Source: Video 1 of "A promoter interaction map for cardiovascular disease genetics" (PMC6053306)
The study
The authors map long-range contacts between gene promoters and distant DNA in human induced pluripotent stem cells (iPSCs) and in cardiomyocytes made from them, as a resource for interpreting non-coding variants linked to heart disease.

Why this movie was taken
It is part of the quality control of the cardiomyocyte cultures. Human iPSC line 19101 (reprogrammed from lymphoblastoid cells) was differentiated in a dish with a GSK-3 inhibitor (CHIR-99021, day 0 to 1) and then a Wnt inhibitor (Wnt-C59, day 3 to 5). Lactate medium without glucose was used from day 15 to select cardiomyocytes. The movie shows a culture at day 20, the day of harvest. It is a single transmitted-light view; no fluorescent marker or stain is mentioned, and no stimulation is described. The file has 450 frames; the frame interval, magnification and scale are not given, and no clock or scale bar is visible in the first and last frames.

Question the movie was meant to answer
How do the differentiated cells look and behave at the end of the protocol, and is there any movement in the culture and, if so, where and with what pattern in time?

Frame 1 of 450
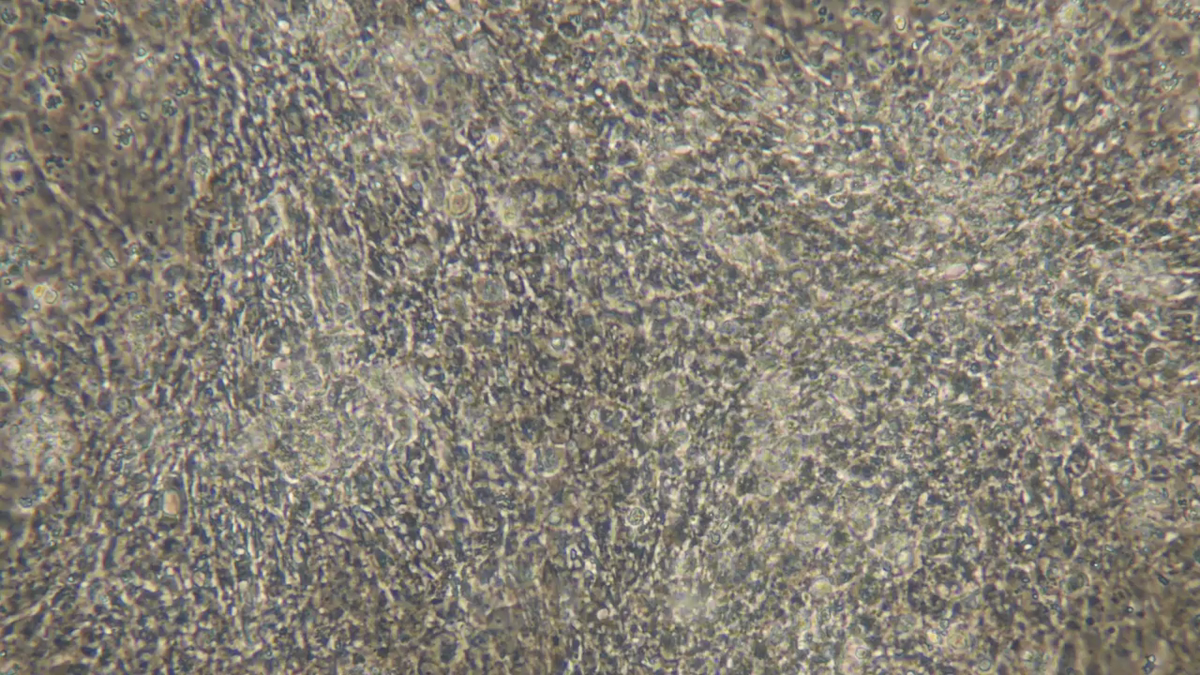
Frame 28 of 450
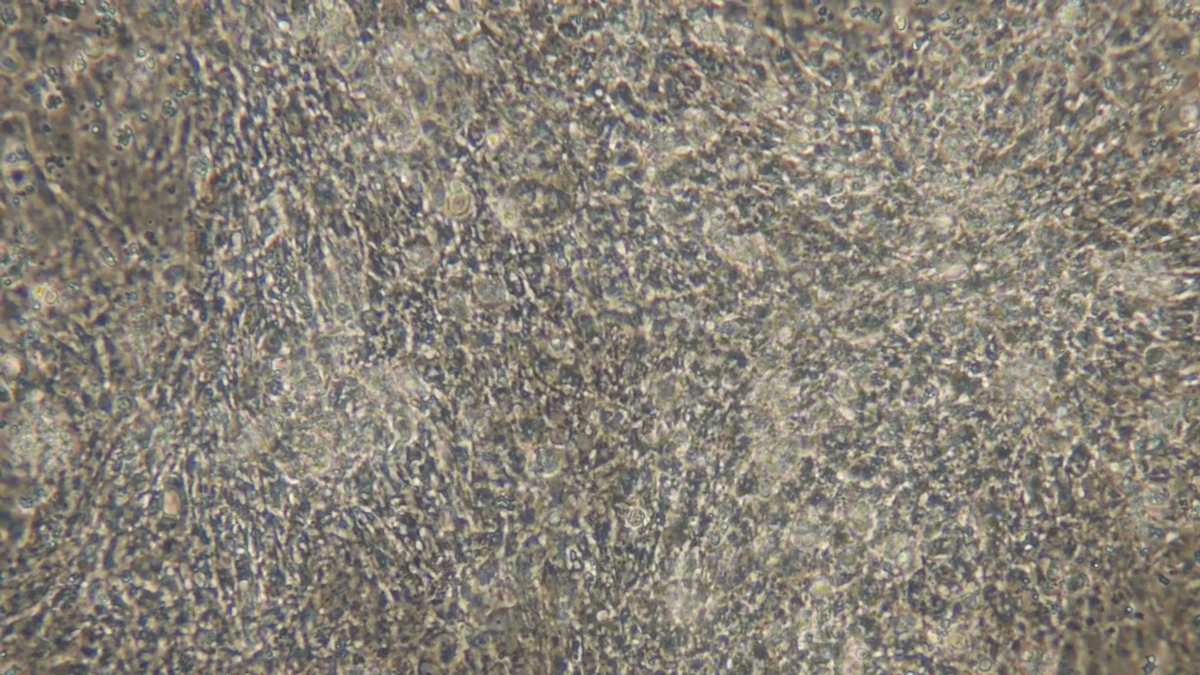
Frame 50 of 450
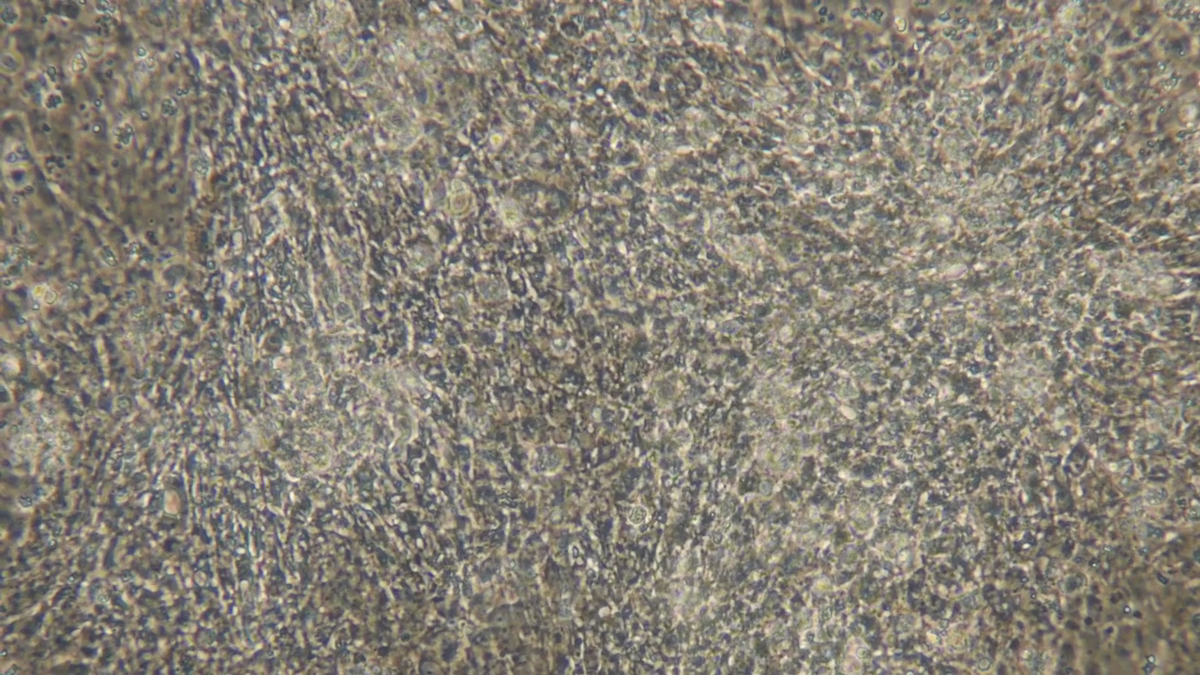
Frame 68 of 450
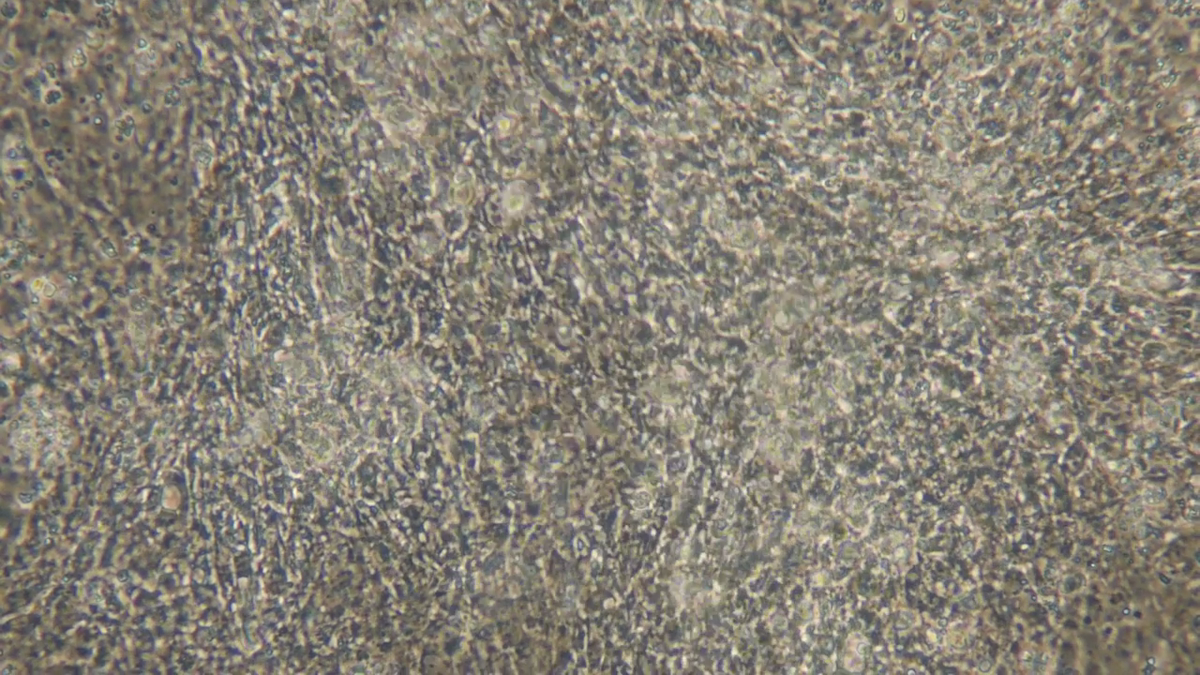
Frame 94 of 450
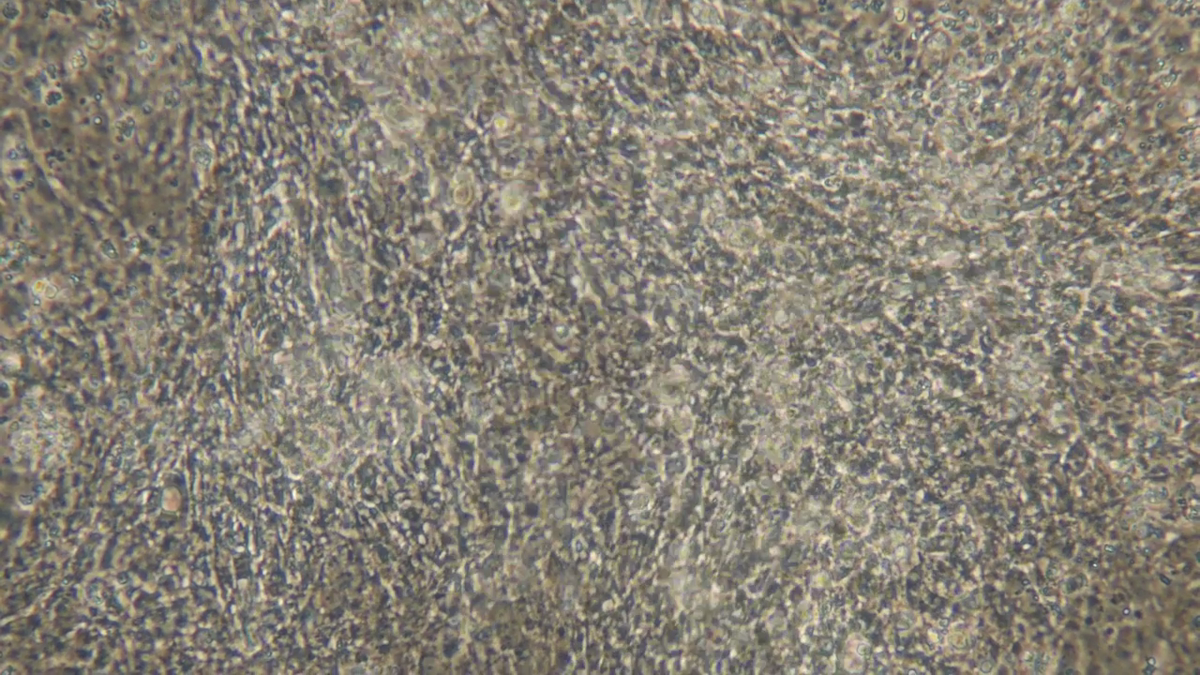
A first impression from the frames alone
Every beat is followed by a second, sharp swing in the opposite direction at a fixed delay. Seen: after each upstroke and curved decay, the kymograph shows a distinct V-shaped excursion past the resting position, then a return to the same baseline. It follows all sixteen onsets whose later cycle is recorded, furthest about 16-17 frames after onset (31, 57, 83, 110 and so on to 430). The swing at frames 1-9 fits an unseen beat before the movie. Tissue in the right half lengthens about three frames before the left half. Simple viscous recoil should approach rest without overshooting, and a damped spring should not stay nearly home first and then swing away. Inference: uneven late relaxation is the leading explanation. Others are an aftercontraction, or late contraction or release of coupled tissue outside the view that tugs the field back. A simple twitch-and-relax readout would miss this or count it as an extra beat.

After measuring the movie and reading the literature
Uneven relaxation swings heart-cell sheet back each beat
In 16 of 16 scorable beats of one heart-cell culture, the sheet swings opposite to its first pull as it relaxes, when the centre, which shortened first, is already longer than at rest while both flanks are still short; that this uneven relaxation drives the swing is likely but untested.

A sheet of heart cells can move twice for one contraction if its parts do not contract and let go together. That is the best reading of this movie, but its cause is untested: there is no calcium, voltage, contraction block or second culture.

The observation holds. Motion tracking finds 17 onsets 26.6 frames apart, and 16 of 16 scorable beats have a second swing 16.75 ± 0.12 frames after onset. In every beat, 93-94% of the sites that move in both phases move in opposed directions. One corner is almost still, so the dish did not jolt, and template matching gives the same displacements. Brightness cycles at about 94 frames, unrelated to beating.

One part of the first reader's reasoning needs changing. The tissue does not come nearly home before swinging away. Between the movements the sheet is still about 1.1% smaller and at least 2.9 px displaced on average. A line can pass its starting position because pulls balance there, not because muscle has relaxed.

Strain suggests why. In 16 of 16 beats the centre is short while the left is stretched just after onset; at the swing the centre is longer than rest (+1.2%) while left (-1.7%) and right (-0.8%) are short. Template matching repeats the late pattern in 16 of 16. The early region appears to pull, then give way, so net motion reverses. That the central lengthening is passive is inference.

Uneven relaxation in the view is not sufficient. The middle top and bottom edges move 5-7 px downward together at the swing, so outside tissue probably contributes. Two of the reader's candidates therefore act together.

Aftercontraction remains possible. The left third shortens a further 0.4% in all 16 beats. Field area recovers without reversal in all 16, which my controls show would expose a field-wide second contraction of 0.5%, but not one of 1% confined to the left third. Counting local shortening minima was even less sensitive.

The source paper says only 'spontaneous, uniform beating'; its two cardiomyocyte quality figures and its reporting form contain no motion data. The nearest work, PMC7511828, saw relaxation spread from the centre of human iPSC heart-cell sheets, with two relaxation speed peaks, and suggested passive stretch of the centre. What is left as new is a direct strain measurement in one younger, unpaced sheet, and a caution that displacement along one line can show two peaks where only one field-wide contraction is seen: modest interest.

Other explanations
1. Out-of-view tissue: contributing about 75%; sole cause about 12%. For: at the swing the middle top edge moves +5.1 px and middle bottom edge +6.6 px, both downward, so tissue beyond must change length if it is anchored further out. Against sole cause: staggered strain inside the view in 16 of 16 beats, although passive tissue pulled from outside could share some of that pattern.
2. Aftercontraction or second activation: about 10%. For: left third deepens in 16 of 16 beats, the right in 0 of 16; 2.8% of sites have two shortening minima, some in a strip left of centre with the second at phase 15.5-16. Against: field area recovers without reversal in 16 of 16. Positive controls (averaged beat): a synthetic 0.5% second shortening of the whole field, or 2% of the left third, reverses the area curve, but 0.5% or 1% in the left third does not. Counting minima was weaker: a 1% event at phase 17 was found at 8% of sites, 2% at 33%. So a field-wide second contraction is disfavoured; a small local one is not excluded.
3. Passive elastic ringing: about 3%. Against: area stays reduced before the swing in 16 of 16 beats.
4. Stage motion, exposure or focus: <1%. Against: near-still corner, non-rigid field, brightness not beat-locked, sharpness flat across the swing.

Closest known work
Nearest: PMC7511828 (passages opened; its figures and videos were not available to view). Same: spontaneous hiPSC-CM sheets; mechanical order not simply electrical order; relaxation fastest centrally and spreading outward; authors suggest the centre may be passively stretched; fast and slow relaxation speed peaks; contraction and relaxation directions vary with pacing site. Differs: older sheets (44-70 days) on electrode arrays, speed and direction vectors; a search for strain, displacement and baseline found no strain map or displacement crossing rest.
PMC6895104 (passages opened): image-correlation displacement and strain maps of a spontaneously beating cardiomyocyte tissue with several contraction roots; no opposite late swing in passages read.
PMC11221812 (passages opened): motion readout of iPSC-CM, double beats excluded as arrhythmia; no such swing in passages read.
PMC9937795 (passages opened): in pig ventricles, non-uniform contraction and relaxation between segments is treated as physiological in small degree; organ-level analogue, not cell sheets.
Left as new: the direct measurement, in 16 of 16 beats of one young unpaced sheet, of central area above rest during flank shortening, tied to a two-way displacement.

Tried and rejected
Camera or stage jolt: rejected. Duplicate frames: none. Exposure cycle: real, not beat-locked. Flow error: rejected by template matching of displacement and of strain; the first attempt stopped on a software error. Counting shortening minima to exclude a second contraction: failed its positive control at the swing time. Field-area test: passes its control for a field-wide event but misses 1% in the left third, so that rival stays open. Pause as true rest: rejected in 16 of 16. Uneven relaxation inside the view as the complete cause: rejected, edges move. Conduction delay as cause of late left shortening: not testable without frame rate, scale or voltage.

